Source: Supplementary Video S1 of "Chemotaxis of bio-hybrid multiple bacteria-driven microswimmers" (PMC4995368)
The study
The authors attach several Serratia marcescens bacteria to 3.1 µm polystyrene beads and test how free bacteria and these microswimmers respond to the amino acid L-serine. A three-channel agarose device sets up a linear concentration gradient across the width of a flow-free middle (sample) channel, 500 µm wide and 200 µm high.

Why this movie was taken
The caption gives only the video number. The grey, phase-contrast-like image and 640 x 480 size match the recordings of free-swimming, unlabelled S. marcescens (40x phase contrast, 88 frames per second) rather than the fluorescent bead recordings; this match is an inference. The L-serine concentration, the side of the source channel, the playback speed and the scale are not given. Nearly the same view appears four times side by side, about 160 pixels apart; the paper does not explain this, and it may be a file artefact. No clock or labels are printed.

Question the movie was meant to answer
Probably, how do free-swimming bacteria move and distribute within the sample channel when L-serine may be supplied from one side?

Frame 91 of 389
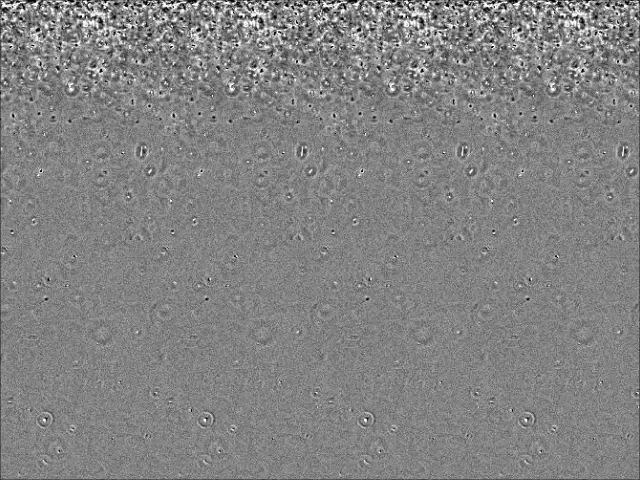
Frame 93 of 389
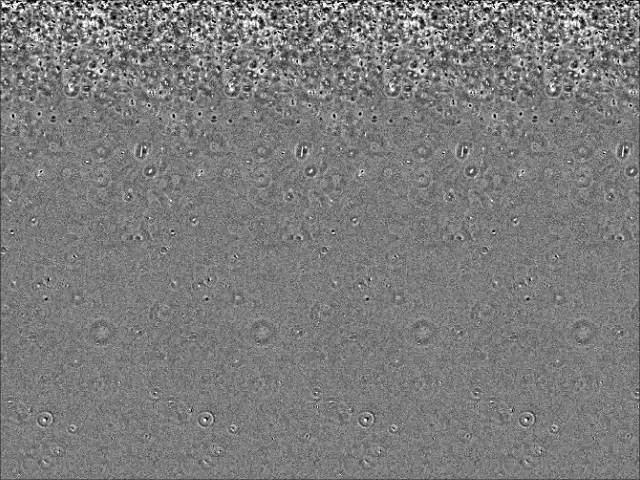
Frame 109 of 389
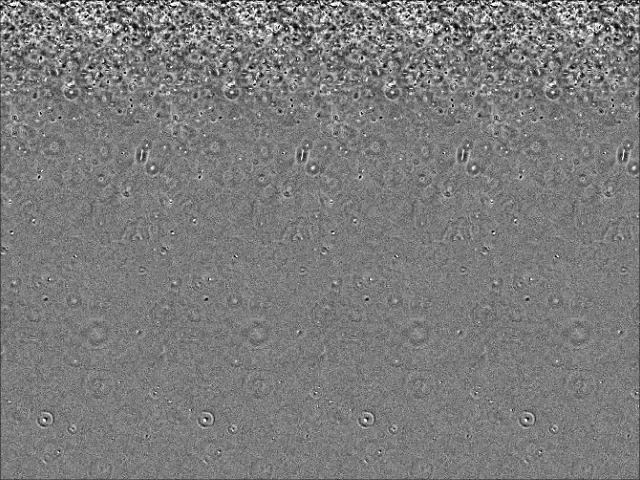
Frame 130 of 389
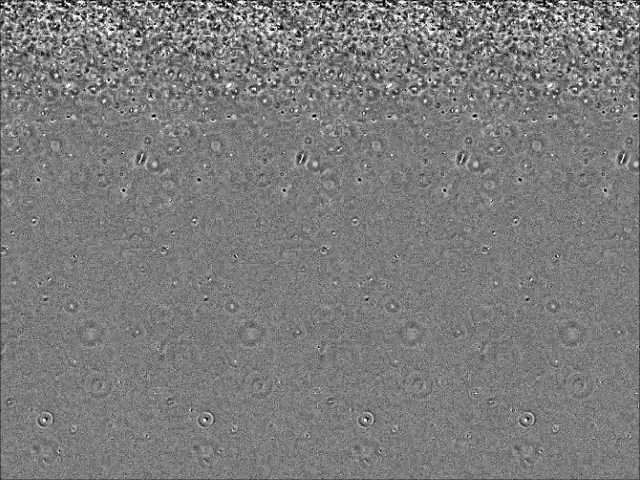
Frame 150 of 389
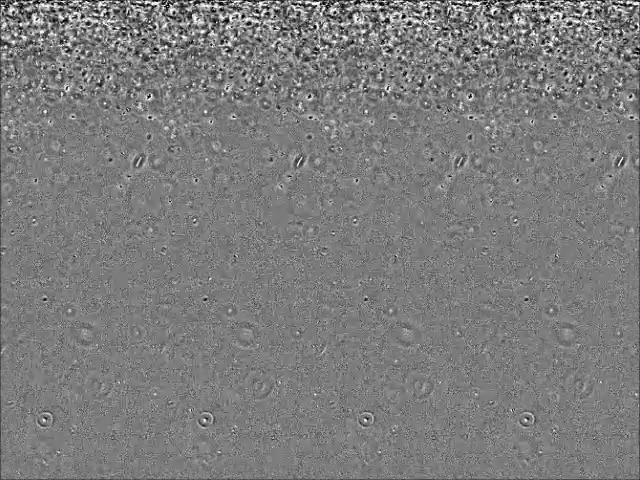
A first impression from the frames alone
The long rod's heading seems to follow its body axis, as in slow self-propulsion. The notes treat the rod's path as nearly straight and its tilt as thermal wobble unrelated to travel. Following the rod by eye through the contact sheets suggests a link. While it is near upright (about 91-130) it moves almost straight away from the band with little sideways shift. While it leans (about 141-320) it also slips sideways, toward the side its leading end points. At its strongest lean (about 200-243) outward progress slows and sideways progress is relatively largest. Once upright again (about 337-388) the sideways shift stops. A passive rod carried by a uniform current would not steer with its lean. Thrust along the axis predicts this link. A passive rod under a steady in-plane force would also glide toward its axis, but more weakly. It would be a very slow swimmer, covering only about four of its apparent lengths in the recording. One rod and hand-read positions make this a lead, not a result.

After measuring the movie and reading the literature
Long rod swims roughly along its body axis
One long bacterium-like rod travels roughly along its own body axis, with its path turning somewhat after its body, as an ordinary wobbling swimmer would; whether it is really slow cannot be read from this shrunken, clockless film.

A bacterium driven by a bundle of flagella is pushed roughly along its long axis, so its path turns when its body turns. The first reader suspected this of one long rod. Thrust itself could not be tested: the film has no motor mutant, no tracer beads, no scale and no clock.

The link is there in the pixels. The rod's heading lay within 15 degrees of its axis in 16 of 18 blocks. It went 59.7 px along its axis, with only 3.1 px net across. Copies of the view agree to about 0.1 px. The correlation between heading and lean is 0.76, p = 0.024 against equally slow surrogate leans. At frames 306-339 the body swung the other way before the path followed.

Model tests cut both ways. Thrust locked exactly to the axis is rejected: it predicts a tighter, steeper link than the slope of 0.72 and r of 0.76 seen. A swimmer whose path lags its axis by about 15 pictures fits best, but I chose that lag after seeing the data. Passive rods under a steady force reached the observed r in 17.5% of noisy runs and fit slightly better than plain swimming when given more parameters. Yet they gave so low a resistance ratio in 0 of 300 runs, as did uniform flow. On the rod's side of its strip, 11 track pieces went up and 2 down while the rod went down; on the other side 21 went down and 7 up, so swimming plus a local drift stays open. One second body, weakly elongated and picked by eye, matched its axis in 5 of 6 blocks.

'Very slow' is not supported. In the rod's strip 36 of 52 moving pieces were slower, although a faster-biased set had a median of 0.36 against its 0.30 px per picture. The supplement says the film is composed of several videos along the gradient. The 160.5 px repeat and an object cut near y = 240 suggest a four-by-four mosaic of shrunken frames; this is inference. Then one pixel is near 1 um, and at 88 fps the rod moves near 26 um/s, against 26-28 um/s in Fig. S1.

The cause, if swimming, is familiar. Simulated long cells wobble by a mean of 21 degrees about their path, and lengthened E. coli keep swimming. What is left is one S. marcescens example with an unproven lag. I claim this for one rod only. The original 88 fps recording, with axis and heading tracked at full size, would settle speed and lag.

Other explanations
1. Swimming plus weak local drift: 0.10. Fit drift (-0.04, 0.06) px/picture, RSS 0.132 (3 parameters); 2.7% of simulations resemble the data. Left-side pieces mostly go down, right-side ones up. Not excluded.
2. Passive rod under a steady in-plane force: 0.06. For: RSS 0.140, r reached in 17.5% of noisy runs, slope 0.27-0.68 close to 0.72. Against: ratio as low as observed in 0 of 300, P 0.009; a second body goes the other way, but in another strip, which the supplement suggests is another video.
3. Uniform current, lean unrelated: 0.02. RSS 0.206, 0 of 300, right-side neighbours mostly oppose it.
4. Fit, compression or stage artefact: 0.02. Copies agree to about 0.1 px; 58 non-rod track pieces in the strip moved 4 px or less while the rod moved 58 px.

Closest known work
Nearest: PMC7940165 (opened at passages). Simulated elongated peritrichous cells: body axis precesses about swimming direction, mean wobble 21 deg. Same: axis near, not equal to, heading (12 deg rms here, in projection). Differs: simulation, B. subtilis-like.
PMC5435708 (opened at passages): cephalexin-lengthened E. coli swim; longer cells run straighter, and slower. Differs: species, drug, many cells.
PMC6126814 (opened at passages): Salmonella, bundle pushes body off axis and causes wobble.
PMC8291660 (opened at passages): run-and-tumble model.
PMC4995368 (source, opened at passages): population speeds in this species.
Left as new: only one untreated S. marcescens example, with an unproven lag.

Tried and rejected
My first draft cited '98% of swimmer runs reach the observed r' as support; that is misleading, since the observed r then sits in the swimmer's lowest 2%. Replaced by two-sided model comparison, which rejects rigid axis-locked swimming.
Speed comparison: 46 movers gave median 0.36, 10-90% 0.22-0.57 px/picture, but only movers over 8 px were kept, which favours fast ones; in the rod's strip 36 of 52 moving pieces over 4 px were slower than 0.30. So the rod is not unusually slow here.
Circular-shift p near 0.000: too optimistic. Montage seams by row correlation: dominated by compression blocks, no proof. Body-frame variance anisotropy and thermal arguments: not used. Four copies as replicates: rejected.

